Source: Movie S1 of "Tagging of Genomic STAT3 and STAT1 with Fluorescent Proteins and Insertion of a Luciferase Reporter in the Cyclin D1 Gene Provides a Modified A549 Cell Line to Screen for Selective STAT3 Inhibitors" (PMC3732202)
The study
The authors use zinc finger nucleases to put fluorescent tags into the cells' own STAT3 and STAT1 genes in A549 human lung carcinoma cells, so that both transcription factors can be followed live at native expression levels and used to test candidate inhibitors.

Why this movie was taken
It is part of the basic test of the tagged line, with both cytokines given together (IFN-γ and IL-6, 100 ng/mL each according to the matching figure) and no inhibitor. Live cells of one clone, pre-incubated with 1 µM Hoechst 33342. Left: what looks like transmitted-light DIC with Hoechst (blue, nuclei). Right: merge of STAT1-GFP (green) and RFP-STAT3 (red). The label "+ INF-γ / IL-6" marks cytokine addition. The printed clock runs from 0 to 48 min over 18 frames. The matching figure used a 40x oil objective; no scale bar is visible.

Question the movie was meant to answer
Does the distribution of either tagged protein within the cells change after the cytokines are added, and if so, where and how soon?

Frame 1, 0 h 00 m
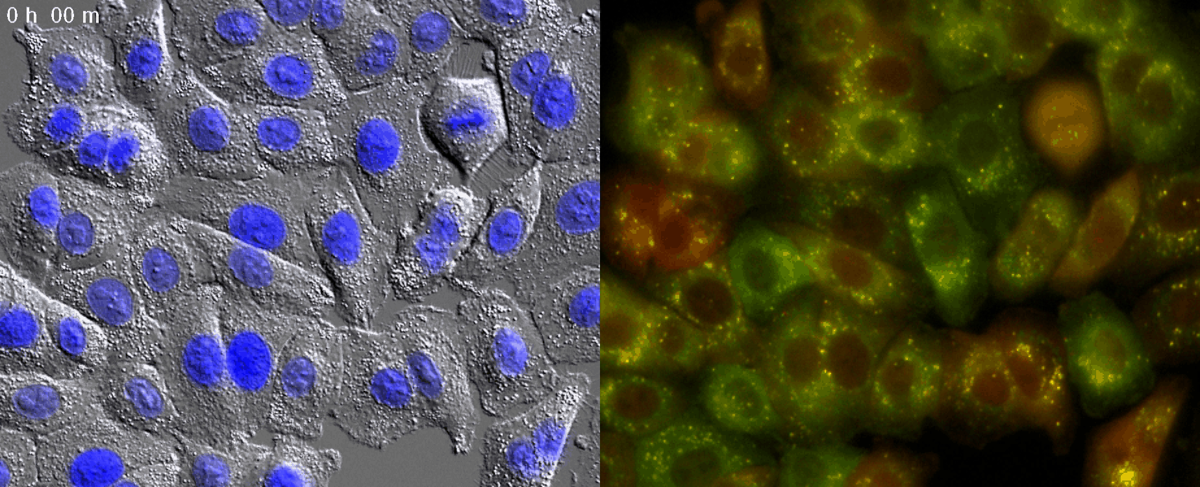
These A549 lung carcinoma cells are unstimulated, and both transcription factors are in their resting distribution; the cytokine label has not yet appeared. STAT1-GFP lies mainly in the cytoplasm, leaving most Hoechst-stained nuclei as darker ovals, at about 0.6 of the signal around them. RFP-STAT3 is spread more evenly, with nuclei at about 0.85 of the surrounding cytoplasm and in some cells equal to it. That fits other work showing that unphosphorylated STAT3 is constantly imported and exported through nuclear pores [PMC6895884].

From other work, IFN-γ activates JAK1 and JAK2 at its receptor, mainly driving STAT1 phosphorylation, while IL-6 acts through gp130 and JAKs, mainly on STAT3. Phosphorylated STATs pair through their SH2 domains, enter the nucleus via importins and bind DNA. The experiment asks whether the two proteins, at native expression levels, make this move, and when.

The balance of STAT1 to STAT3 differs between neighbours even within one clone, so each cell is best judged against its own baseline. One rounding cell has its chromosomes aligned in a metaphase plate. Both STATs fill the rest of it diffusely, as expected once the nuclear envelope has broken down, but dim slightly over the plate, so they are not gathering on its chromosomes. The perinuclear puncta shine in both channels, so they are probably autofluorescent lysosomes or lamellar-body-like vesicles, although tagged protein in endosomes or aggregates cannot be excluded.

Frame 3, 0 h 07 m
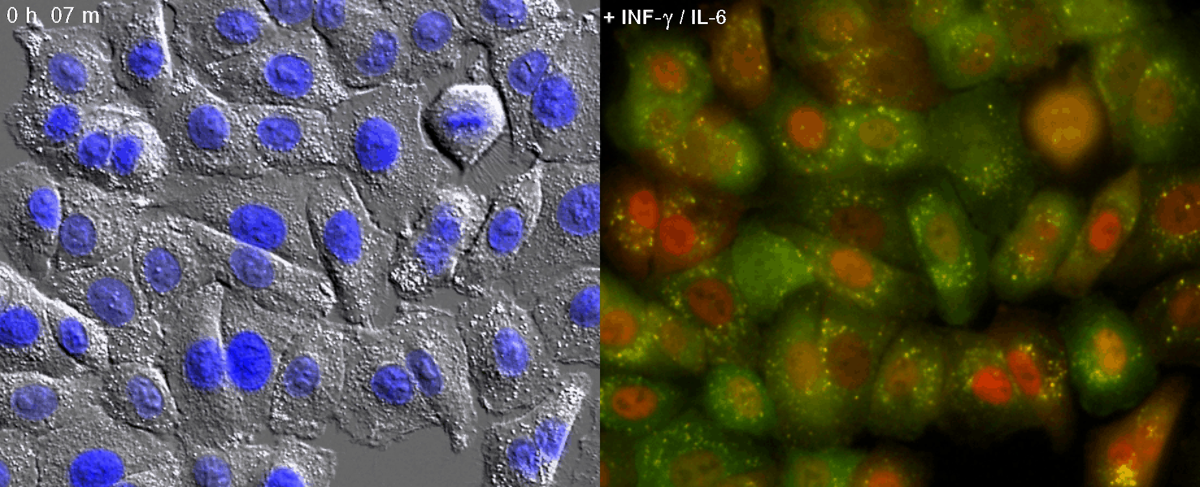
RFP-STAT3 has moved into the nuclei within minutes of cytokine addition. Many nuclei are already brighter at 5 min, when the label first appears, and by 7 min RFP-STAT3 has made about half of the rise in a typical nucleus, which now outshines its cytoplasm. In the STAT3-rich pairs the surrounding cytoplasm dims as the nuclei fill, so existing protein is relocating; this is also too fast for new synthesis. Darker patches inside some nuclei are probably nucleoli, which exclude activated STAT1-GFP in other cells [PMC6895884].

The likely cause is gp130–JAK phosphorylation of STAT3 at Tyr705, with import of the dimers then outrunning their export. Holding by DNA is probably not the main reason, since stimulated STAT3 accumulates in nuclei without DNA-binding activity in other work [PMC6895884].

STAT1-GFP has started to move too, but less strongly. Its nuclear signal is already up at 5 min, and by 7 min a typical nucleus has filled only to match its cytoplasm, so STAT1-rich nuclei are no longer dark holes and some nuclei carry both signals. The merge cannot show whether the two share heterodimers.

Cells respond unevenly, and some nuclei barely change. The metaphase cell shows no such concentration, having no nuclear envelope to concentrate STATs behind.

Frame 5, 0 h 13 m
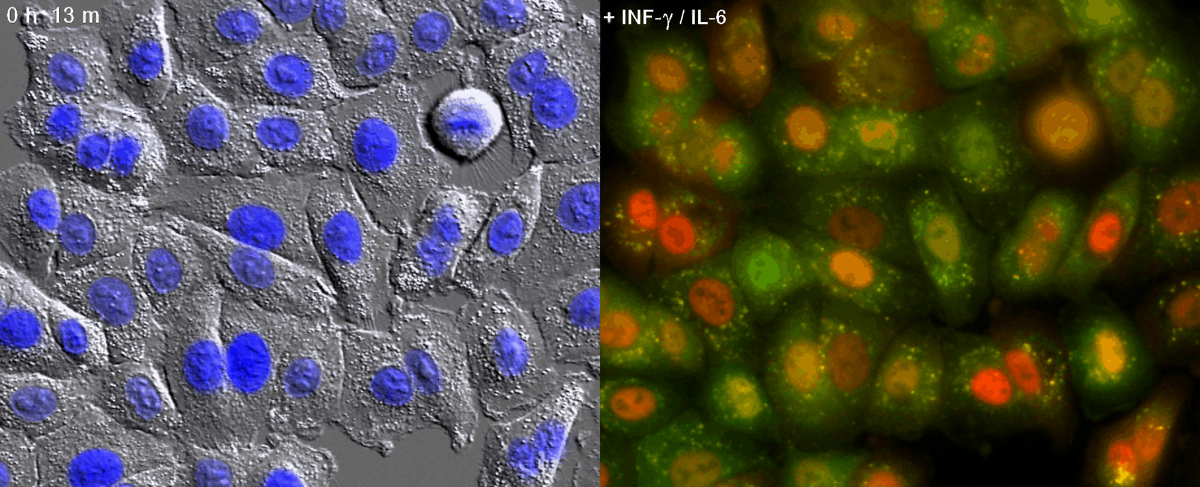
STAT1-GFP is now clearly accumulating in nuclei, a few minutes behind RFP-STAT3. Both began rising by 5 min, but a typical nucleus passes half of its eventual gain at about 7 min for STAT3 and about 11 min for STAT1. The plainest case is a STAT1-rich cell with little visible STAT3: its nucleus is barely distinguishable from the cytoplasm at 7 min, begins to stand out at 10 min and is the brightest compartment by 13 min. Abundant RFP-STAT3 partners are therefore not needed, and STAT1 homodimers are the likely form, although untagged STAT3 could be present. IFN-γ receptor signalling, phosphorylating STAT1 at Tyr701, is the probable driver. In companion recordings of this line, IFN-γ alone fills nuclei with STAT1 while STAT3 hardly moves, and IL-6 alone moves STAT3 while STAT1 stays put.

STAT1's emptier starting nuclei delay the moment when they outshine their surroundings, but STAT1 also lags when measured against its own total rise. The delay therefore probably lies partly in slower activation or import.

STAT3 is still building up in the STAT3-rich pairs, while several neighbouring nuclei shift toward a mixed signal as STAT1 joins STAT3. Other nuclei remain dim, so the response is still uneven.

The mitotic cell retracts its tapered edge and rounds further, but its chromosomes stay aligned and both STATs remain diffuse.

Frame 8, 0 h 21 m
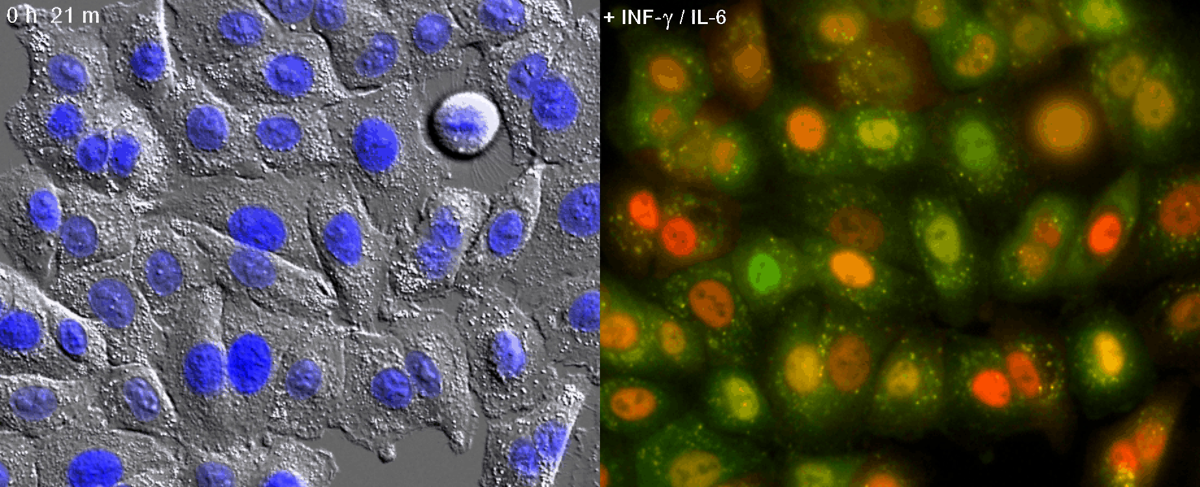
STAT1 is now nearing the end of the move that STAT3 led. In the STAT1-rich, STAT3-poor cell, STAT1-GFP brightens in the nucleus while the surrounding cytoplasm dims, so existing protein is relocating here too. Most of this shift happens by 18 min and little is added by 21 min, though other STAT1-rich nuclei, such as the one nearest the mitotic cell, fill more slowly and are still rising. STAT1 is probably approaching a balance in which import of phosphorylated dimers is matched by nuclear dephosphorylation and export, although a shrinking cytoplasmic pool would also slow the rise.

RFP-STAT3 still gains modestly in the binucleate-looking STAT3-rich pair, and mixed-signal nuclei brighten alongside. Probable nucleoli remain dark within filled nuclei, so the STATs occupy the nucleoplasm selectively. Some nuclei stay dim, perhaps reflecting lower tagged STAT or receptor levels.

The perinuclear puncta stay outside the nuclei but have dimmed by about a third in both channels. Puncta also fade before any cytokine is added in a companion recording, so bleaching of autofluorescent vesicles is likelier than a STAT pool draining into nuclei.

The mitotic cell remains in metaphase with both STATs diffuse, so its chromosomes have stayed aligned for at least 21 min.

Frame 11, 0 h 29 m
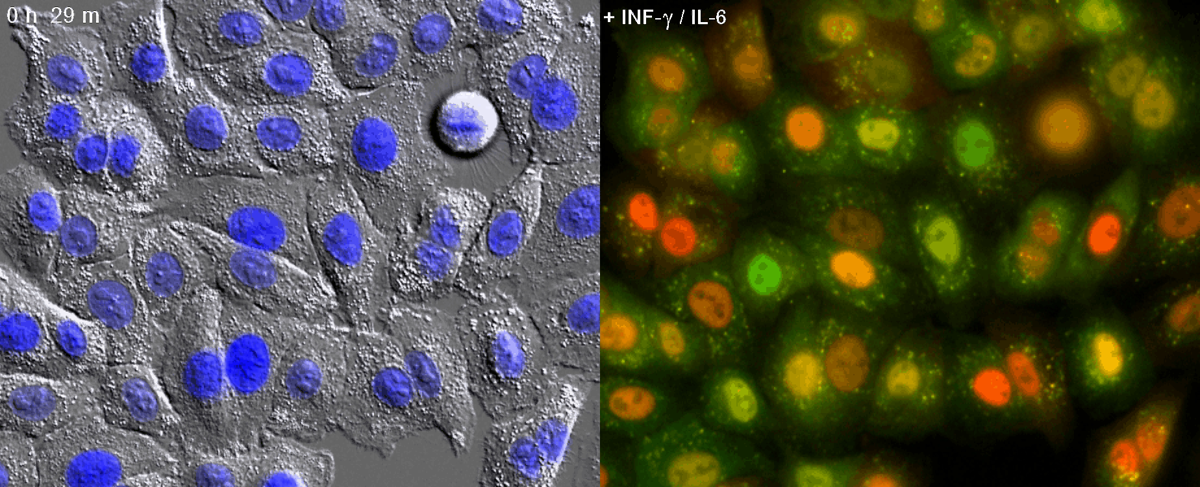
STAT3's nuclear load has levelled off, while STAT1 is still creeping upward. RFP-STAT3 does not change between 21 and 29 min in a typical nucleus; the brightest pairs sit near the top of the display range, where a small gain would be hidden, but dimmer nuclei are flat too. STAT1-GFP rises by about 9% in a typical nucleus over the same time, including the STAT1-rich, STAT3-poor one, so the slowdown noted by 21 min was not yet a full plateau. The STAT1-rich cell nearest the mitotic one has a nucleus that stands out better from its cytoplasm, and an elongated mixed-signal cell shifts toward STAT1. That shift comes from added STAT1, since the cell's nuclear RFP-STAT3 holds steady.

A held nuclear level probably reflects continued cycling, with dephosphorylated STATs exported, rephosphorylated at still-active receptors and re-imported. The frames show only the net balance. There is no general return to the cytoplasm, so any negative feedback, such as SOCS3 induction, has not visibly reversed the response.

The mitotic cell still holds its metaphase plate, with both STATs diffuse.

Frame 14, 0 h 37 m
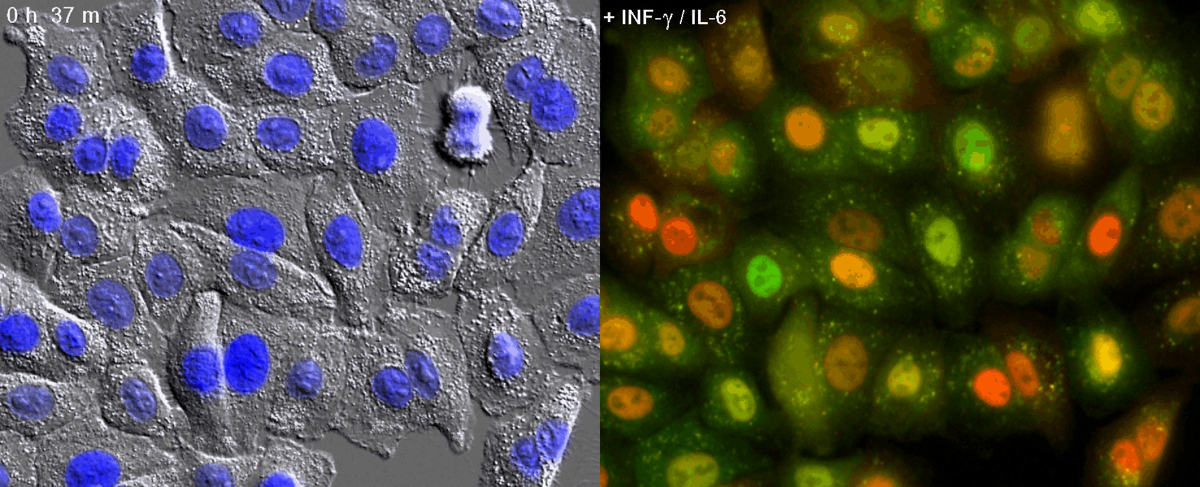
Two cell-cycle events now redistribute the STATs in single cells, while the interphase response mostly holds. In a mixed-signal cell beside a larger nucleus, both STATs are still concentrated in the nucleus at 32 min, are leaking outward by 34 min and fill the whole cell by 37 min, although the Hoechst-stained DNA stays in place. At 34 min RFP-STAT3 has left further than STAT1-GFP, but one frame of one cell cannot establish an order. The cell is probably entering mitosis and its nuclear envelope breaking down. Export after dephosphorylation is unlikely, since neighbouring nuclei stay full. Nuclear concentration therefore probably depends on the envelope; binding to DNA does not visibly hold the pool there, which fits live imaging of mouse stem cells in which STAT3 is excluded from mitotic chromosomes [PMC5156526].

The earlier mitotic cell leaves metaphase: its plate loses its sharp edge at 32 min, it elongates as its chromosomes separate by 34 min, and a cleavage furrow pinches it by 37 min, with blebs at the poles. Both STATs remain diffuse and spread into both halves.

Elsewhere, RFP-STAT3 begins to slip, by about 5% in a typical nucleus since 29 min, while STAT1-GFP still rises slightly in the STAT1-rich nuclei, including the one nearest the dividing cell.

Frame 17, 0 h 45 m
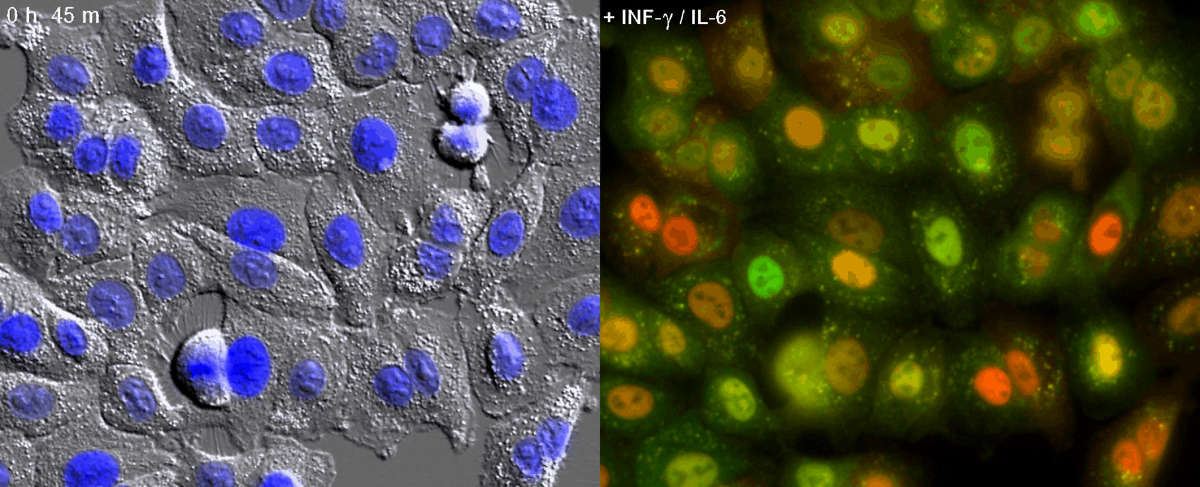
The cell whose nucleus lost its STATs is now plainly in mitosis: its DNA gathers into a compact mass by 40 min and a narrow, plate-like band by 45 min. It pulls in its long ends by 40 min and is domed by 43 min, flattened only against its neighbour, leaving fine retraction fibres on the ground it vacated. STAT1-GFP and RFP-STAT3 stay diffuse and are slightly dimmer over the chromosomes, so neither gathers on them. Their brighter signal reflects the same protein in a thicker cell rather than new synthesis, as the cell's total barely changes. Actomyosin tension and osmotic swelling drive such rounding in other cells.

The dividing cell's furrow narrows until two daughters are distinct, still touching. By 43–45 min each has a brighter STAT patch that overlaps its DNA only loosely. This may be early re-import as nuclear envelopes re-form, but the thickness of the round daughters could look the same.

In interphase cells both STATs remain nuclear. RFP-STAT3 now dims in nearly every nucleus, by about 12% since 29 min, while STAT1-GFP holds, so mixed nuclei shift toward STAT1. The dividing cell loses little RFP over the same time, so bleaching alone may not explain the fall. Modest STAT3 export is possible, but no cytoplasmic gain is visible and the response has not broadly reversed.

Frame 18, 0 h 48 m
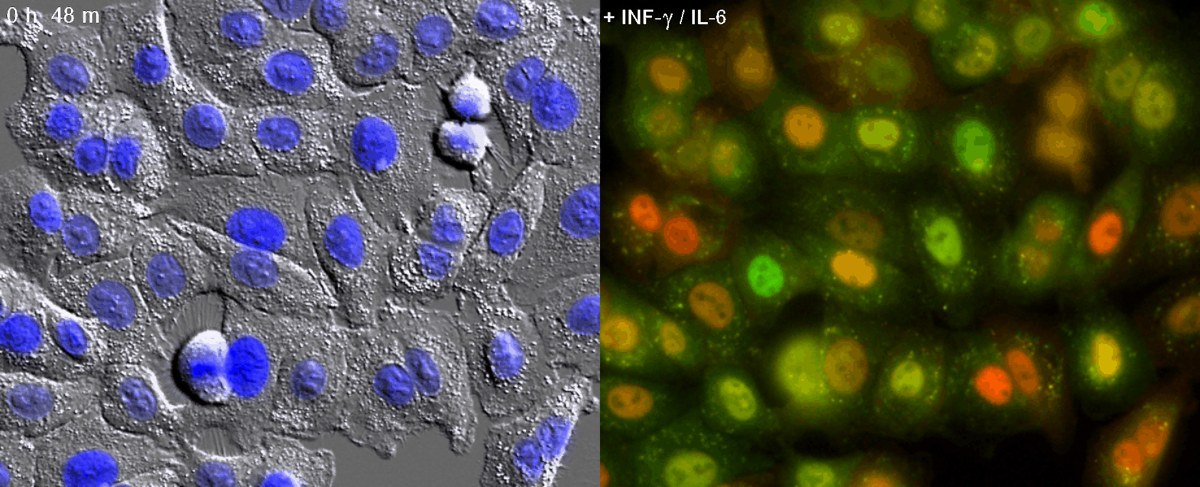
The interphase cells hold most of their response to the end of the movie: RFP-STAT3 and STAT1-GFP stay concentrated in nuclei, at about three and two times the surrounding cytoplasm, with no general return. STAT1 is on a plateau and STAT3 has slipped only slightly, so export and dephosphorylation must still be nearly balanced by import or retention, and negative feedback has not visibly won by 48 min.

The cleft between the two daughters deepens as cytokinesis proceeds, though a thin bridge could still join them, and they stay rounded on their retraction fibres. Their STAT signal now looks smoother, and the brighter patches are less distinct. This weakens the suggestion of early re-import at 45 min; cell thickness and focus explain those patches better. Re-formed nuclei able to concentrate STATs are not yet evident.

The other rounded cell keeps its chromosomes in a compact plate, with both STATs diffuse around it, so it has reached a metaphase-like stage about 11 min after its nucleus emptied.

Both proteins thus move into nuclei, each beginning by 5 min, with STAT3 half-way at about 7 min and STAT1 at about 11 min.

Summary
STAT1 and STAT3 are latent transcription factors. Other work shows that cytokine receptors activate JAKs, whose tyrosine phosphorylation of STATs promotes dimerisation, nuclear import and DNA binding. At rest (0 min), STAT1-GFP lies mainly in the cytoplasm, while RFP-STAT3 is spread almost evenly between cytoplasm and nucleus. Both are already rising in nuclei by 5 min, when the cytokine label first appears. RFP-STAT3 leads, half-way at about 7 min and level by 18–21 min. STAT1-GFP is half-way at about 11 min and creeps upward until about 34 min. The cytoplasm dims as nuclei fill, so existing protein relocates. Probable nucleoli stay dark. Interphase nuclei keep both proteins through 48 min, although RFP-STAT3 dims by about 14% after 29 min while STAT1-GFP holds.

Mitosis overrides this distribution. A metaphase cell holds both STATs diffusely, begins anaphase at 32–34 min, furrows by 37 min and forms two daughters by 45 min. Another cell loses its nuclear STATs between 32 and 37 min, then rounds up and gathers its chromosomes into a plate by 45 min. At rest and after stimulation, both STATs dim slightly over the chromosomes.

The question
Yes: both tagged proteins move from cytoplasm to nucleus. Both begin by 5 min, but STAT1-GFP only matches its cytoplasm by 7 min and clearly exceeds it by 10–13 min; comparing 0 with 13 min shows both, and 29–48 min shows that they largely stay. The direction is clear, but timing is only partly answered. Cytokine addition falls somewhere between 0 and 5 min, so the true delay is uncertain. STAT1's emptier starting nuclei make its lag look longer, but it lags by about 3 min even against its own total rise. With both cytokines present, this movie cannot assign each move to one cytokine. The companion recordings can: IFN-γ alone moves STAT1 with little STAT3, IL-6 alone moves STAT3 with little STAT1, and before any cytokine the nuclei do not fill. None of them shows phosphorylation, dimer type or transcription. Some nuclei respond weakly.

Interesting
First, a filled nucleus releases both STATs as its cell enters mitosis (32–37 min), before its DNA forms a plate. Envelope breakdown probably ends retention, so division might interrupt signalling. I am confident of the release and the mitosis, less so of the envelope as cause. Exclusion of STAT3 from mitotic chromosomes in live mouse stem cells [PMC5156526] fits. A nuclear-import reporter, a lamin marker and phospho-STAT staining would test it.

Second, the STAT1:STAT3 balance varies widely within one clone, and a STAT1-rich cell with little visible STAT3 still fills its nucleus. The variation is clear; its origin (expression noise, allele copy number or cell-cycle stage) is unknown. Tracking lineages, sorting and regrowing extremes, and comparing target-gene output would help.

Third, nuclei drift toward STAT1 late (29–48 min) because RFP-STAT3 dims in nearly all of them. The dividing cell loses much less RFP, which argues against bleaching alone, so STAT3 signalling may be fading first, perhaps through SOCS3; confidence is low because no cytoplasmic gain is visible. Separate-channel measurements, bleaching controls, phospho-STAT time courses and SOCS3 knockdown would decide.

